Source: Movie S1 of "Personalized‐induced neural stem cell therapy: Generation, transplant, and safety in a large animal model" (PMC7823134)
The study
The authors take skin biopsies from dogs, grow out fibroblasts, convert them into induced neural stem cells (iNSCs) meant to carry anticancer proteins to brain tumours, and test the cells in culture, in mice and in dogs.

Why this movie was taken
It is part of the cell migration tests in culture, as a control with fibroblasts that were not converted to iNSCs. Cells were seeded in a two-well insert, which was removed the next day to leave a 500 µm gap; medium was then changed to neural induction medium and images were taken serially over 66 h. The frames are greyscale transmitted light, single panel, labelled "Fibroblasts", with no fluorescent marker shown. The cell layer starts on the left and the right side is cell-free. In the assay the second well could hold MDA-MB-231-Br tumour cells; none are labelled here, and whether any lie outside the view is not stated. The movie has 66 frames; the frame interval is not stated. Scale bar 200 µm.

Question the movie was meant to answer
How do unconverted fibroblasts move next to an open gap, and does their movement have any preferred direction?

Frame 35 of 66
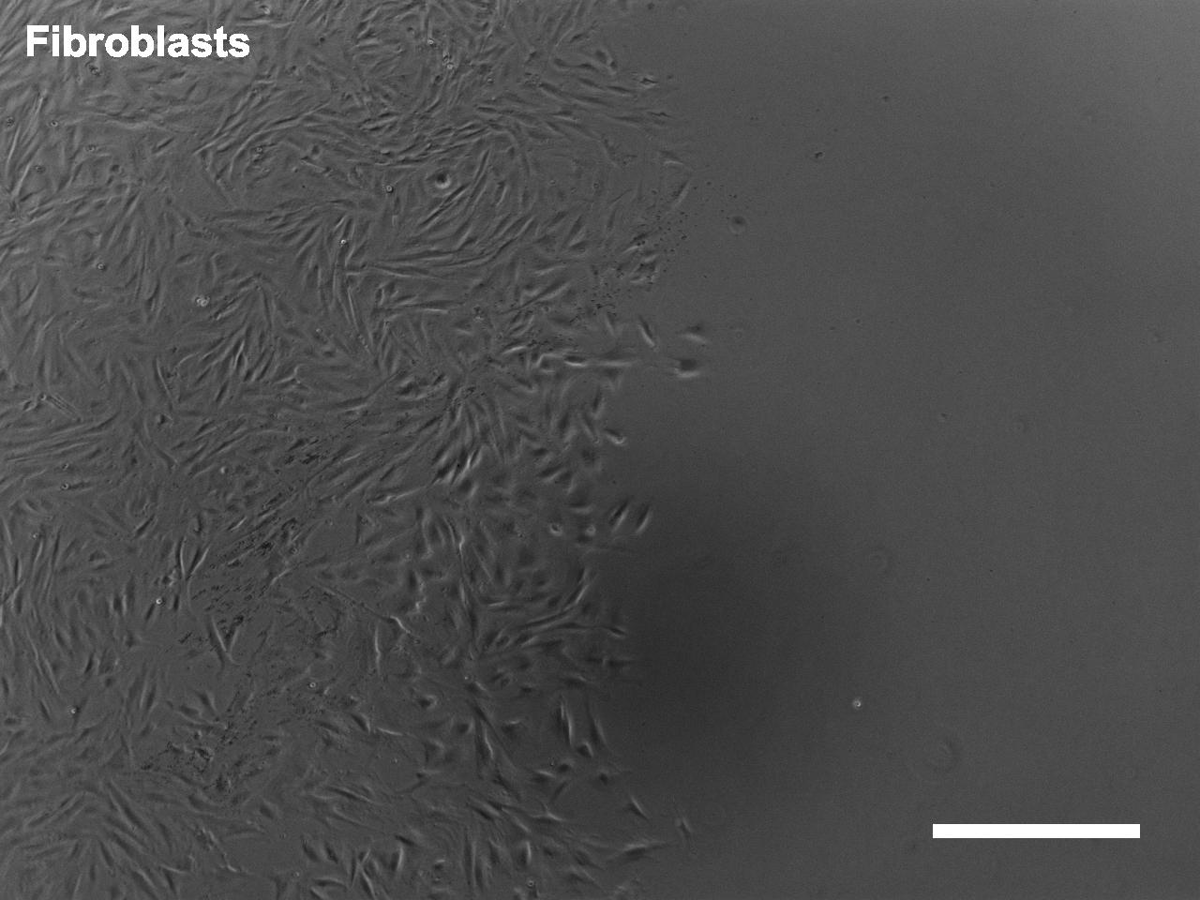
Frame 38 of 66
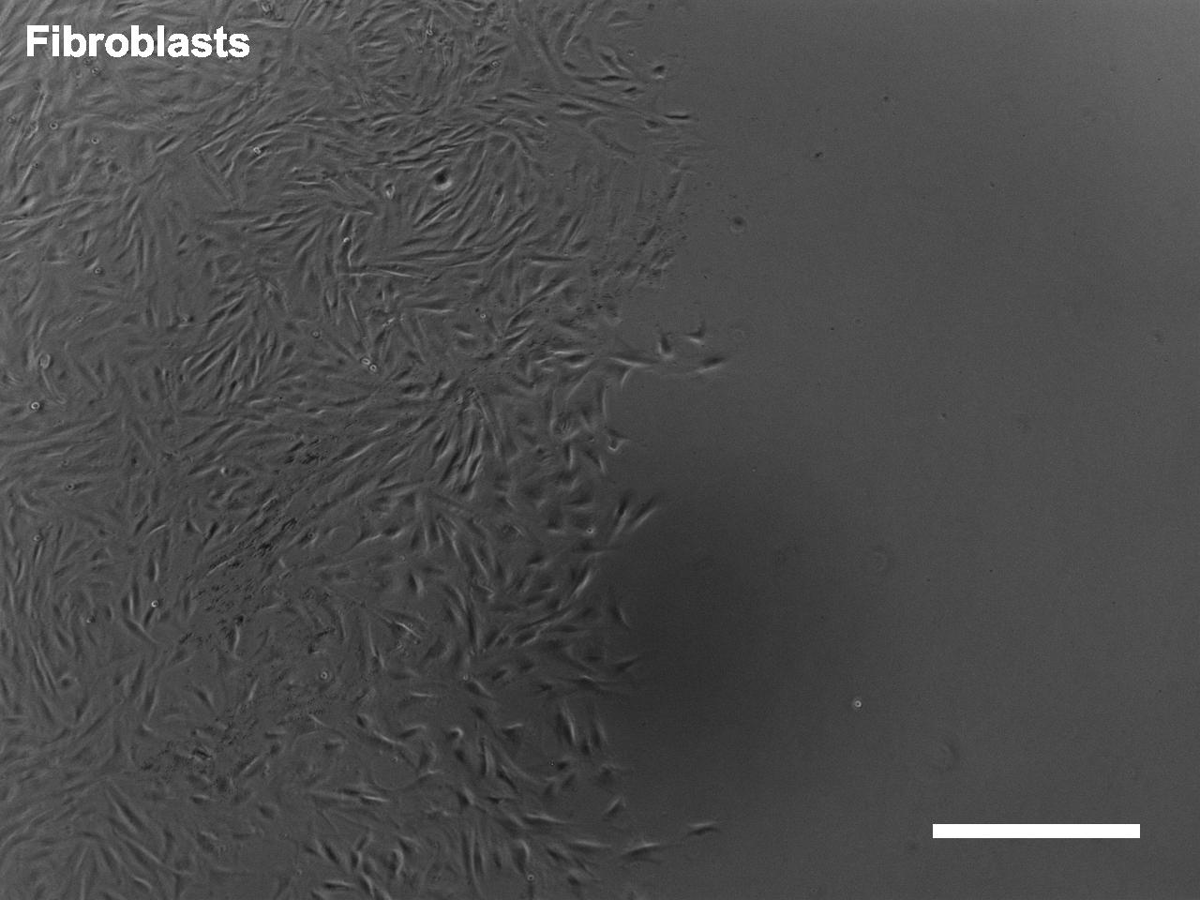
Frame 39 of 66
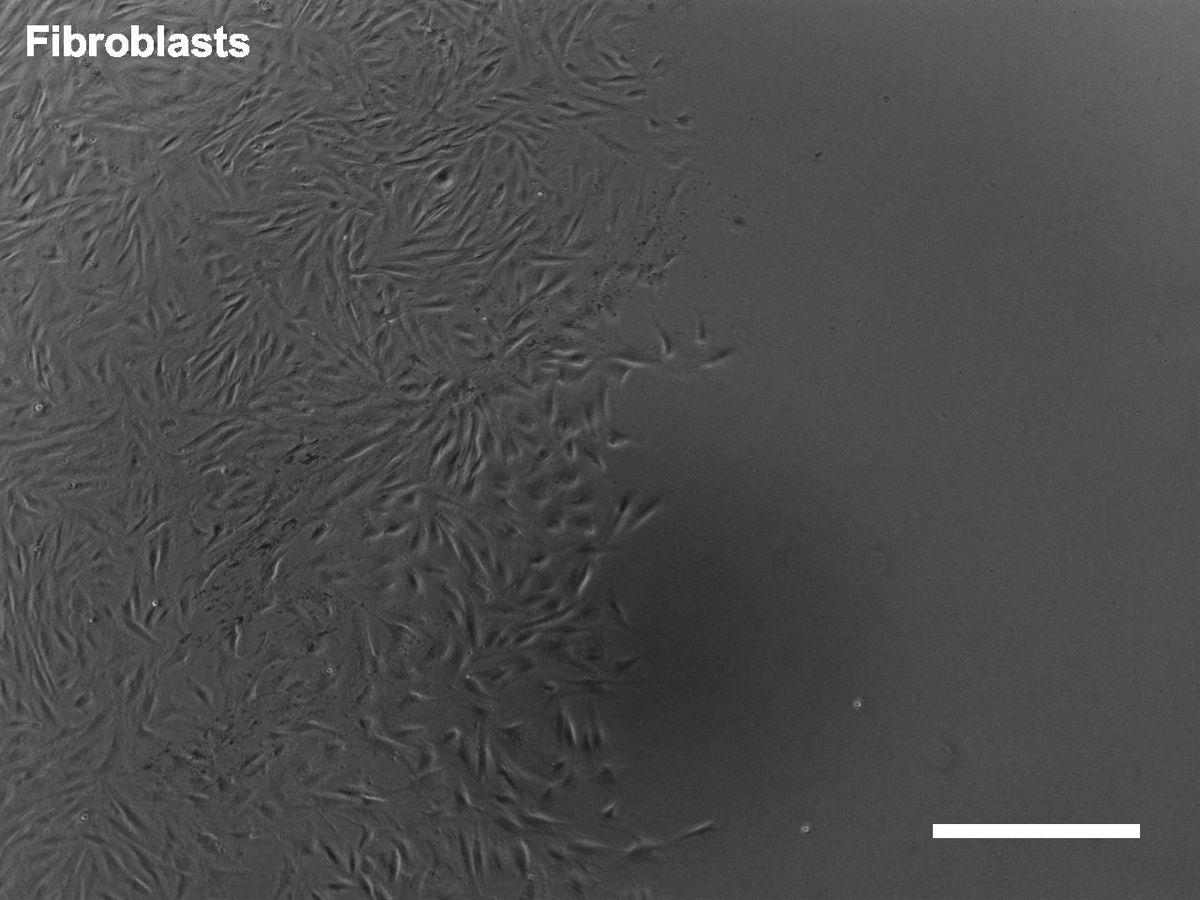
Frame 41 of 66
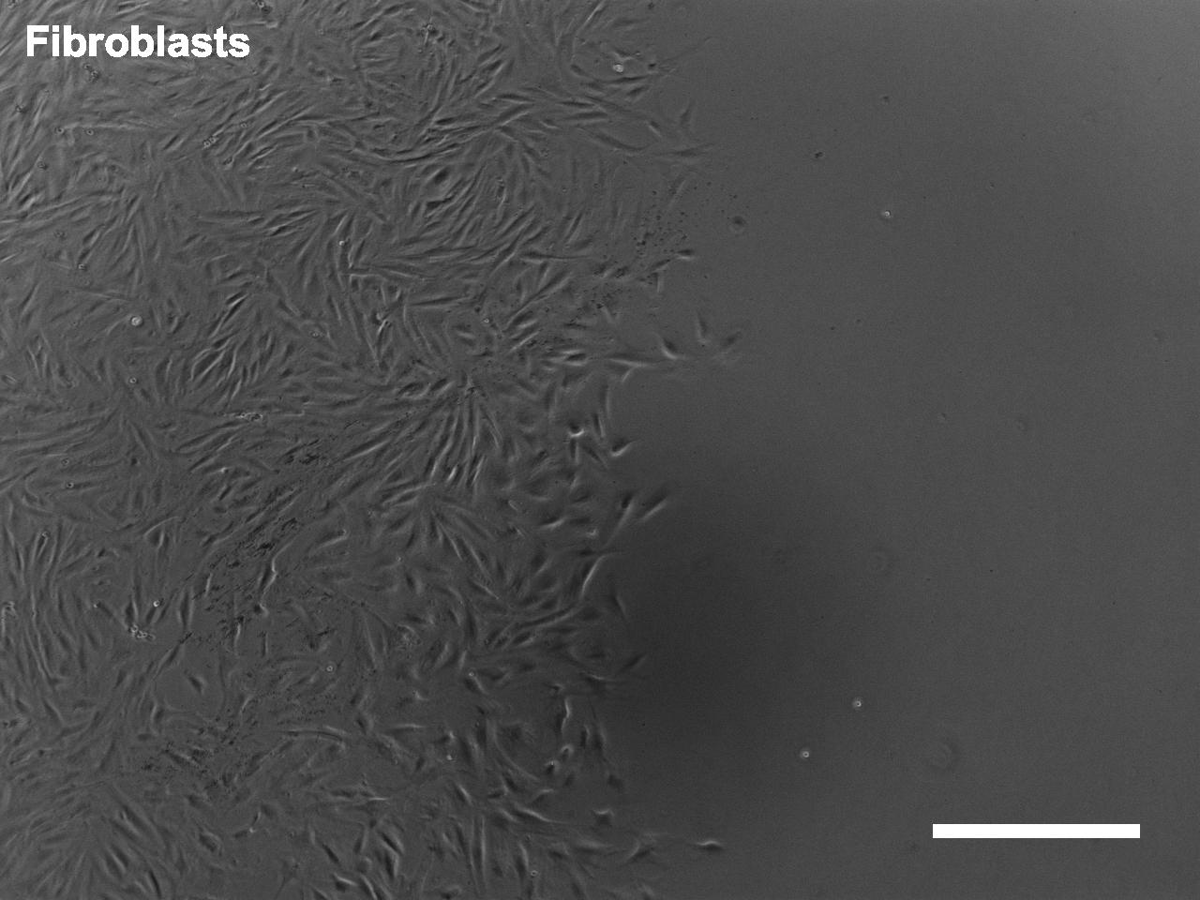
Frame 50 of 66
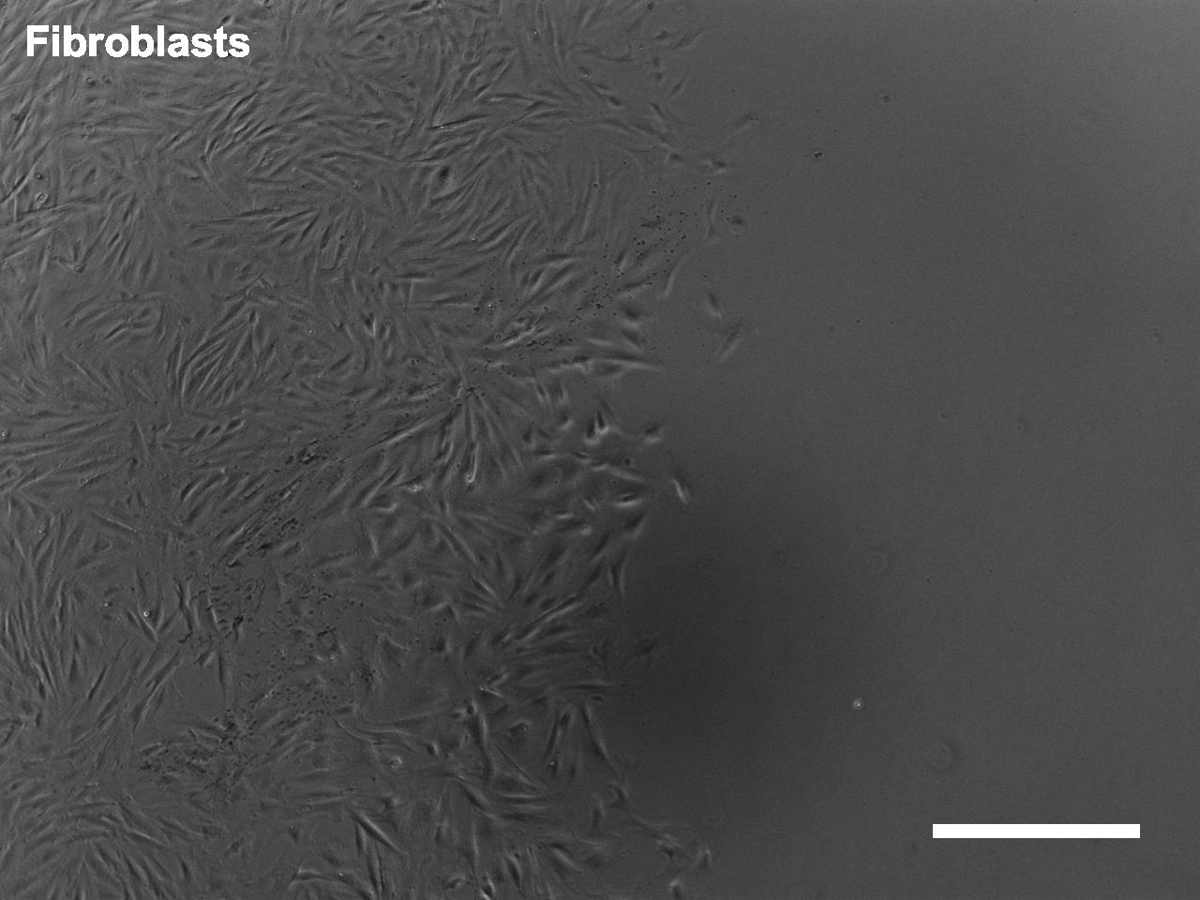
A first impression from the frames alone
Spindles converge into a fan whose apex stays put for about 30 frames. Seen: from about frame 34 elongated fibroblasts radiate from one point toward the gap side and deep into the layer. The pattern sharpens to frame 66 while its apex shifts by no more than about a cell width, although nearby edge cells crawl tens of µm. Known: elongated cells align on contact and form orientational defects, and asters can act as organising points for density or stress. Inference: the apex is either a pinned defect or a mechanical anchor (dark residue, or a strongly adherent or contractile cell). Lasting convergence could channel tension or cells toward the most active part of the front. The movie does not show whether cells flow in or out along the rays.

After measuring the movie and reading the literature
A fan of fibroblasts with a steady tip
In a sheet of dog skin fibroblasts, neighbouring cells line up into one fan whose tip stays within about a cell width for some 30 frames; the tip lies on a small mark on the dish, but across 16 such fans in two movies tips lie near marks about as often as chance gives.

Skin fibroblasts are spindle-shaped and line up with their neighbours when crowded. Where differently aligned patches meet there are points with no defined direction. The reader noticed one, a fan with a steady tip.

What speaks against the larger idea comes first. Anchoring by marks on the dish is not a rule: of the 8 best fan sites in this movie 3 lie within 8 px of a speck (1.6 expected), and in sister movie S3 1 of 8 (1.3 expected). Of 287 specks, 94% have no strong fan. Traction, matrix and clean-plastic controls cannot be had from these movies.

The fan itself is real: one fan, the strongest in its layer. It is absent at frames 10-18, visible by 34-36 and strongest at 60-66. Residue was masked, and drift after frame 7 is under a pixel. Radial order in its sector goes from 0.39 to 0.85. On 40-60 px circles the winding becomes mostly +1/2, a comet-like defect and not an aster; larger circles are unstable, and the tracked defect core sits about 30 px from the visual tip. From 34 to 66 the tip wanders with SD 6 and 12 px and shifts about 13 µm. A cruder fit was unstable.

A steady tip is ordinary here: 13 of 139 +1/2 tracks last 15 frames or more. S3 has another fan of this kind, tracked for nearly 50 frames; iNSCs in S2 show only weak fans.

For this one fan a mark may still matter. A speck cluster at the tip was there from frame 1, and cell tips end on it. The site is 2.2 px from a speck, which happens by chance 4% of the time, though I picked this fan because it was striking. Cells along the speck band were partly aligned with it before the fan formed. I give anchoring 0.25. The cause is untested.

Channelling of cells to the front is not supported: net flux is 0.03 +/- 0.04 px/frame, with drift in from the left and out to the right, by a method that recovers most of an added inflow. Tension cannot be seen.

The paper calls the motion Brownian. The passages I read, and Figure 1, say nothing of fans or marks, and no figure shows this experiment. Stationary +1/2 defects are known in myoblasts, and ridges can impose defects on fibroblasts. What is left as new is a setting and one suggestive coincidence.

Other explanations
These overlap; probabilities need not sum to 1.
1. The mark holds this fan's tip (about 0.25). For: position and early presence of the cluster, chance 0.04 for this site. Against: 4 of 16 fans near marks, about 2.9 expected; 94% of specks have no strong fan.
2. The speck band guides alignment, and its bend and waist set the fan (about 0.25). For: early alignment on both arms. Against: many rays leave the band, and alignment over the whole band is modest.
3. Cell-made matrix steadies the defect (about 0.3). For: known in myoblasts. No matrix imaged here; untested.
4. One contractile or strongly attached cell at the tip (about 0.1). Different tips end there over time, by eye.
5. The fan channels cells to the front (about 0.1). Net flux is zero within error; small inflow from the left is matched by outflow to the right, as expected from the general drift to the gap.
6. Artefact or residue texture (under 0.05). Residue masked, drift under 1 px, rays are visible cells.

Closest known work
Nearest: PMC10019763 (opened at passages): myoblast sheets with a subpopulation of stationary +1/2 defects, tied to secreted matrix, cells accumulating and a crossed bilayer forming; it credits Elsdale with related work on lung fibroblasts. Same: long-lived stationary +1/2 defects in spindle cells. Differs: no net accumulation found here, bilayering not tested. Left as new: only the setting (dog skin fibroblasts beside a gap) and one tip on a chance mark.
PMC13594122 (opened at passages): primary myoblasts, matrix remodelling stabilises +1/2 defects; fusion differs.
PMC10372565 (opened at passages): fibroblasts on micron ridges that impose +1 and -1 defects, without collective inward migration; designed patterns, integer charge.
PMC4740908 (opened at passages): earlier iNSC work; no defects in the passages read.
PMC7986475, PMC10709656, PMC8478414: titles and abstract openings only.

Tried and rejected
Fan tips sit on marks as a rule: 4 of 16 within 8 px, about 2.9 expected; S3's best fan is 10.3 px from the nearest static object (chance 0.24), and 0 of 8 S3 fans match with a stricter threshold. My earlier reading of S3's best fan as resting on a fixed object was by eye; its template stays within 3 px but matches at only 0.37-0.77 and the stricter threshold does not detect it, so it is withdrawn. Another S3 fan persists after nearby debris is gone. Specks as a sufficient cause. Full aster. Net inflow. Wide-grid centre fit, unstable. A check returned nothing and was rerun as; the first S3 test failed and was rerun as a check.

